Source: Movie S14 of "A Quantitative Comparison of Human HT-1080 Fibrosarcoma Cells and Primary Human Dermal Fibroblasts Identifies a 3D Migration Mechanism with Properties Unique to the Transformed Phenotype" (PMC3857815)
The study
The authors compare human HT-1080 fibrosarcoma cells with primary human dermal fibroblasts, measuring migration, shape and adhesion on defined 2D surfaces and inside 3D hydrogels. The gel ("synthetic ECM") is poly(ethylene glycol) crosslinked with peptides that matrix metalloproteinases can cut, and it carries pendant peptides; RGD is the version that binds integrins.

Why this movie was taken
It is part of a series testing how matrix properties influence HT-1080 cells. Here the adhesive peptide is fully replaced by a scrambled, non-bioactive one (1500 µM CRDGS, 0 µM CRGDS; labelled "0 RGD, Non-adhesive") in a gel of 220 Pa shear modulus. HT-1080 cells are embedded in the gel. Single panel, greyscale transmitted-light view with no fluorescent marker. One focal plane in the middle of a gel about 1000 µm thick, so some objects are out of focus. One frame every 15 min, 24 frames, clock in h:min from 00:00 to 05:45. Scale bar 100 µm.

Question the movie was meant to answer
How do HT-1080 cells behave in a degradable 3D matrix without RGD, in shape and in whether and how far they move over about 6 h?

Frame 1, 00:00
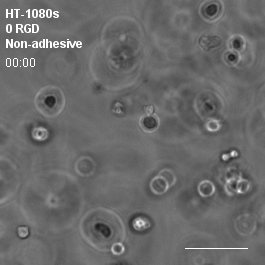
HT-1080 fibrosarcoma cells sit singly or in small groups inside a PEG mesh that they can cut but should grip poorly. In matrices that carry RGD, integrins bind the ligand and couple it to actin. Rac- and Arp2/3-driven protrusions then extend, actomyosin pulls the body forward, and metalloproteinases such as MT1-MMP clear a path by cutting the crosslinks. Here the peptide is scrambled, so proteolysis stays possible while the designed integrin anchor is gone; any remaining grip would have to come from matrix the cells secrete or from serum proteins. The experiment asks whether a soft, degradable gel of 220 Pa is enough for movement, perhaps by bleb-based squeezing, in which cortical contractility pushes the cell against its confinement without strong adhesion.

At the start most cells are rounded, with smooth outlines and no long protrusions, as expected where cortical tension is not opposed by adhesion. The broad haloed discs are probably similar cells above or below focus, so their apparent sizes are unreliable. A few cells depart from this: one near the upper paired cells is elongated and lobed, and small irregular bodies lie beside round ones. These could be blebbing, dividing or dying cells. A single frame cannot show movement or tell these apart.

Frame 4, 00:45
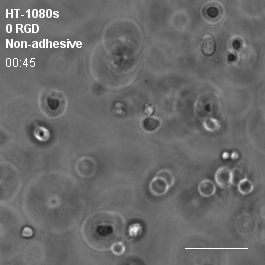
Even without RGD, some HT-1080 cells are actively deforming. The lobed cell near the upper pair swings its long axis through roughly a right angle and ends as a smoother oval with a rounded cap, yet its centre stays almost in place. The round cell at mid-field turns angular, and the large defocused cell lower down keeps reorienting its core. Such broad, reversible shape changes fit actomyosin contractility and blebbing: the cortex generates force, but with little grip, little becomes travel. Adhesion to secreted matrix is not excluded.

Some displacement does occur. In the right-hand cluster, one cell distorts and slides about 20 µm toward the two small bright bodies; its round neighbour shifts only about 4 µm and is left standing apart, while a third, fainter outline overlaps them. The bright cell beside the large lower one moves about 12 µm closer to it, and a small cell at lower left creeps about 7 µm. The nearly unchanged overlapping pair argues against stage drift, although motion in depth could contribute. Continued reshaping makes death unlikely for the lobed cell, and it has not divided. Persistent migration cannot yet be distinguished from local jostling.

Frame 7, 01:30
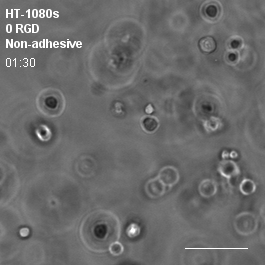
Without RGD, the HT-1080 cells are still generating force, but most of it goes into reversible shape change. The lobed cell near the upper pair stretches obliquely, breaks into several broad lobes, then rounds up with its centre almost unmoved, and the angular mid-field cell also rounds again. The bright cell beside the large lower one puts out a small knob on one side, then on the opposite side, and has neither by 01:30. Such short-lived, shifting bulges fit blebbing: cortical pressure lifts the membrane, then actomyosin rebuilds beneath it and pulls it back.

A few cells do travel. In the right-hand cluster, one shifts about 15 µm toward the two small bright bodies and turns irregular. The overlapping pair, earlier my fixed reference, now slides apart to lie nearly side by side; the cells were already two, so this is not a new division. Pushing on neighbours or softened gel could explain these moves; persistent migration remains unproven.

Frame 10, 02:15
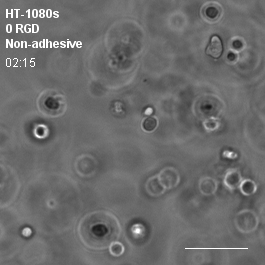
HT-1080 cells can turn some of their shape change into short moves without RGD, but these moves do not persist. In the right-hand cluster, the irregular cell appears to lengthen and taper away from the two bright bodies, then a rounded outline lies beside its neighbour, about 18 µm from the earlier position. A second, darker body already lay under that side of the cell, so the taper may be partly this neighbour showing through rather than a protrusion leading the way. If it is one cell, the move largely reverses its previous displacement and may reuse space already softened by proteolysis, though no track is resolved.

The lobed cell near the upper pair goes from round to oblong, then swings its long axis upright and shifts about 10 µm toward the pair; its centre is no longer fixed. The mid-field cell bulges toward its small bright neighbour and rounds again, which fits bleb retraction. The overlapping pair slips a few micrometres back together, so its earlier separation is not growing. Weak adhesion to secreted matrix remains possible.

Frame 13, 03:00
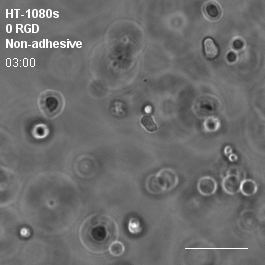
Three hours in, the HT-1080 cells still spend contractile work on reshaping rather than sustained travel. The lobed cell near the upper pair goes from pear-shaped to oval, breaks into several broad lobes, then becomes bean-shaped and shifts about 6 µm away from the pair, undoing much of its earlier approach. The mid-field cell elongates obliquely, then swings its long axis through roughly a right angle with its centre nearly fixed. This suggests a cortex that repeatedly shifts where it yields, without the stable anchor that would hold one front. The bright cell beside the large lower one does travel: it lengthens and steps about 10 µm by 02:45, then comes back toward the large cell by about as much at 03:00.

In the right-hand cluster, the recently rounded cell resolves into a sharp lower outline and a fainter one above. The sharp outline has not shrunk, and a faint outline was already in this place at 00:15–00:30, so a second cell overlapping in depth is likelier than division or a large bleb; the earlier 18 µm move may therefore have mixed two cells. Small changes in sharpness elsewhere could reflect vertical movement or slow focus drift.

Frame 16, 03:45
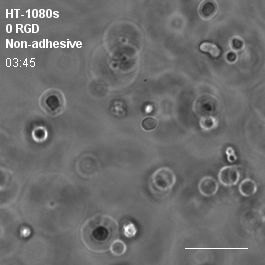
Some HT-1080 cells still make short body displacements without RGD, while others only deform in place. In the right-hand cluster, the sharp cell moves about 14 µm into the space its faint upper outline occupied, leaving its right neighbour. No two separate daughters appear, further weakening division. An inner contour remains inside the rim, so a second, overlapping cell is the likelier reading, although cytoplasm flowing into a large bleb is not excluded. The nearby round cell barely moves, so stage drift is not the cause.

The bright cell beside the large lower one shifts about 8 µm toward it, mostly between 03:15 and 03:30, becoming angular; such a brief step suggests intermittent contractile force. The lobed cell swings obliquely, compacts, then stretches almost crosswise with a waist, its centre nearly fixed; probably uneven cortical contraction rather than division. The mid-field cell rounds up again.

The overlapping pair slides further together, one now almost behind the other, perhaps sharing a softened pocket. Cell–cell adhesion could also hold them there.

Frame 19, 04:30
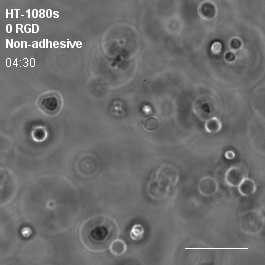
The HT-1080 cells keep moving in short steps without RGD, and several now retrace earlier ones, so activity does not build into a track. The bright cell beside the large lower one moves about 12 µm away, mostly between 04:00 and 04:15, undoing its approach. In the right-hand cluster, the sharp cell drifts about 9 µm back against its right neighbour, which stays still. The overlapping pair separates into a figure-eight. Such reversals fit contractile cells reusing softened pockets, though no track is visible.

The lobed cell near the upper pair shows how a step can arise: its far end withdraws while the pair-side end stays put, leaving a round body about 10 µm closer. Local grip or confinement could hold that end; rounding into depth is possible. The mid-field cell stretches obliquely, then rounds up, leaving a small knob, probably a bleb or retracting tail.

The two small bright bodies in the right-hand cluster now appear as one rounded body, so they may have been lobes of one cell, though overlap in depth remains possible.

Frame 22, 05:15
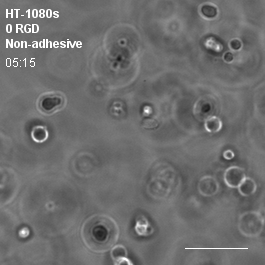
HT-1080 cells still make short, intermittent steps without RGD. The bright cell beside the large lower one elongates obliquely by 04:45, swings upright with darker knobs at both ends by 05:00, about 15 µm from where it was, then compacts with a knob on a different side and gives back about 5 µm. It is left roughly 10 µm from its 04:30 position; renewed polarity or an easier path through cleaved gel could explain this. Changing bulges still favour blebbing, though adhesion to secreted matrix remains possible.

A cell enters at the lower edge, its rim showing from 04:45. The adjacent round cell holds still until 05:00, then moves about 8 µm toward it by 05:15, when the two outlines overlap. This could be pulling through cell–cell contact, or local gel yielding; nearby cells do not share the shift.

The overlapping pair changes most in appearance: its two smooth rims give way at 04:45–05:00 to one broad, mottled mass, and by 05:15 two rough outlines are partly visible again. Vigorous surface blebbing, movement out of the focal plane or early death could each do this; a merger into one cell is not shown. The lobed cell near the upper pair re-elongates and tilts, and the mid-field cell loses its knob, becomes teardrop-shaped, then flattens.

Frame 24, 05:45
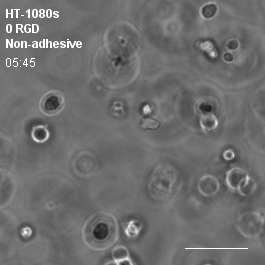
By the end of the movie, the HT-1080 cells remain contractile but still lack sustained direction without RGD. The bright cell beside the large lower one turns back by about 15 µm, mostly before 05:30, while its dark knob changes side. Such quick reversal fits transient polarity within already softened gel.

The lobed cell near the upper pair rounds by 05:30, then lengthens obliquely with a bulge at its far end, its centre shifting about 8 µm. The mid-field cell goes from a smooth oval to a pointed, then blocky outline, almost in place. In the right-hand cluster, the sharp cell becomes angular, rounds, and overlaps its right neighbour further, so one probably slides above the other. The small cell at lower left moves out again by about 4 µm, another swing of a back-and-forth motion of about 7 µm that it has repeated roughly every 1.6 h along one line, as if held in a yielding pocket. The former overlapping pair stays mottled.

Several round cells barely move, ruling out lateral stage drift, but their rims have slowly widened together, so focus has probably drifted and gradual changes in size or contrast should not be read as biology. Over nearly 6 h, a cuttable, soft gel permits blebbing-like reshaping and short steps, but I see no persistent migration in this plane. Traction is probably limiting, although proteolysis and adhesion were not measured here.

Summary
HT-1080 cells in this RGD-free gel could cut the crosslinks but lacked the designed integrin anchor, so contractile work went mainly into reshaping. At 00:00 most cells were rounded, as expected when cortical tension is little opposed by adhesion, and many stayed so. A minority were active. The lobed cell near the upper pair was irregular at 00:00, round at 01:30, bean-shaped at 03:00, compact at 04:30 and elongated again at 05:45, ending only about 10 µm from its start. The mid-field cell changed from round to oblong to blocky almost in place. The bright cell beside the large lower one stepped back and forth by about 8–15 µm throughout. A small cell at lower left rocked by about 7 µm roughly every 1.6 h. In the right-hand cluster, cells separated and then overlapped again. Reversals within gel softened by proteolysis, with transient polarity, would explain this, but neither proteolysis nor adhesion was measured. I saw no clear division.

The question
The movie answers partly. Without RGD, HT-1080 cells are mostly round; active ones become lobed, oblong or angular (00:00, 03:00, 05:45) without long, lasting protrusions. Movement is mostly short and often reversed: among cells I could follow, net displacement over 5 h 45 min was roughly 0–15 µm, less than about one cell diameter. Comparing 00:00 with 05:45 shows this best. For comparison, in the study's Movie S4, with RGD at 1000 µM and the same 220 Pa, five of six HT-1080 cells I followed ended about 40–120 µm from where I first saw them, over 3.5–6 h, and one stayed put. This supports a role for RGD, but S4 is a depth projection in which I followed the clearest dark cells, so it is not a matched control. The cell arriving at the lower edge from 04:45 is a possible exception, since its earlier path lies outside the view. Movement in depth is poorly seen, few cells are in focus, and the rims of still cells widen slowly together, which suggests focus drift.

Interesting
First, the lobed and mid-field cells repeatedly swing their long axes with little travel. This may mean polarity forms but is not stabilised by adhesion. The reorientation is clear, but the mechanism is uncertain: blebs can grow within tens of seconds and begin to be retracted within minutes as the cortex re-forms (PMC5709380), so 15-min frames cannot confirm blebbing. Imaging actin and myosin every few seconds, with blebbistatin or ROCK inhibition, would test it.

Second, the small lower-left cell shuttles along one line for more than three cycles while nearby cells do not. The motion is clear; its cause is not. A contractile rhythm working against an elastic pocket or a weak tether would fit. Neighbours such as the round cell left of the right-hand cluster barely move. Beads in the gel and a myosin reporter would show whether force and gel strain cycle together.

Third, the overlapping pair separates, rejoins and separates again, then turns mottled from about 04:30–04:45, and the arriving cell overlaps a round cell from 05:15. Cell–cell adhesion or shared softened pockets could hold cells together, and the mottling could be blebbing, early death or movement in depth; confidence is low because overlap may be in depth. Confocal stacks, a viability dye, N-cadherin blocking and a protease-sensitive gel reporter would help.

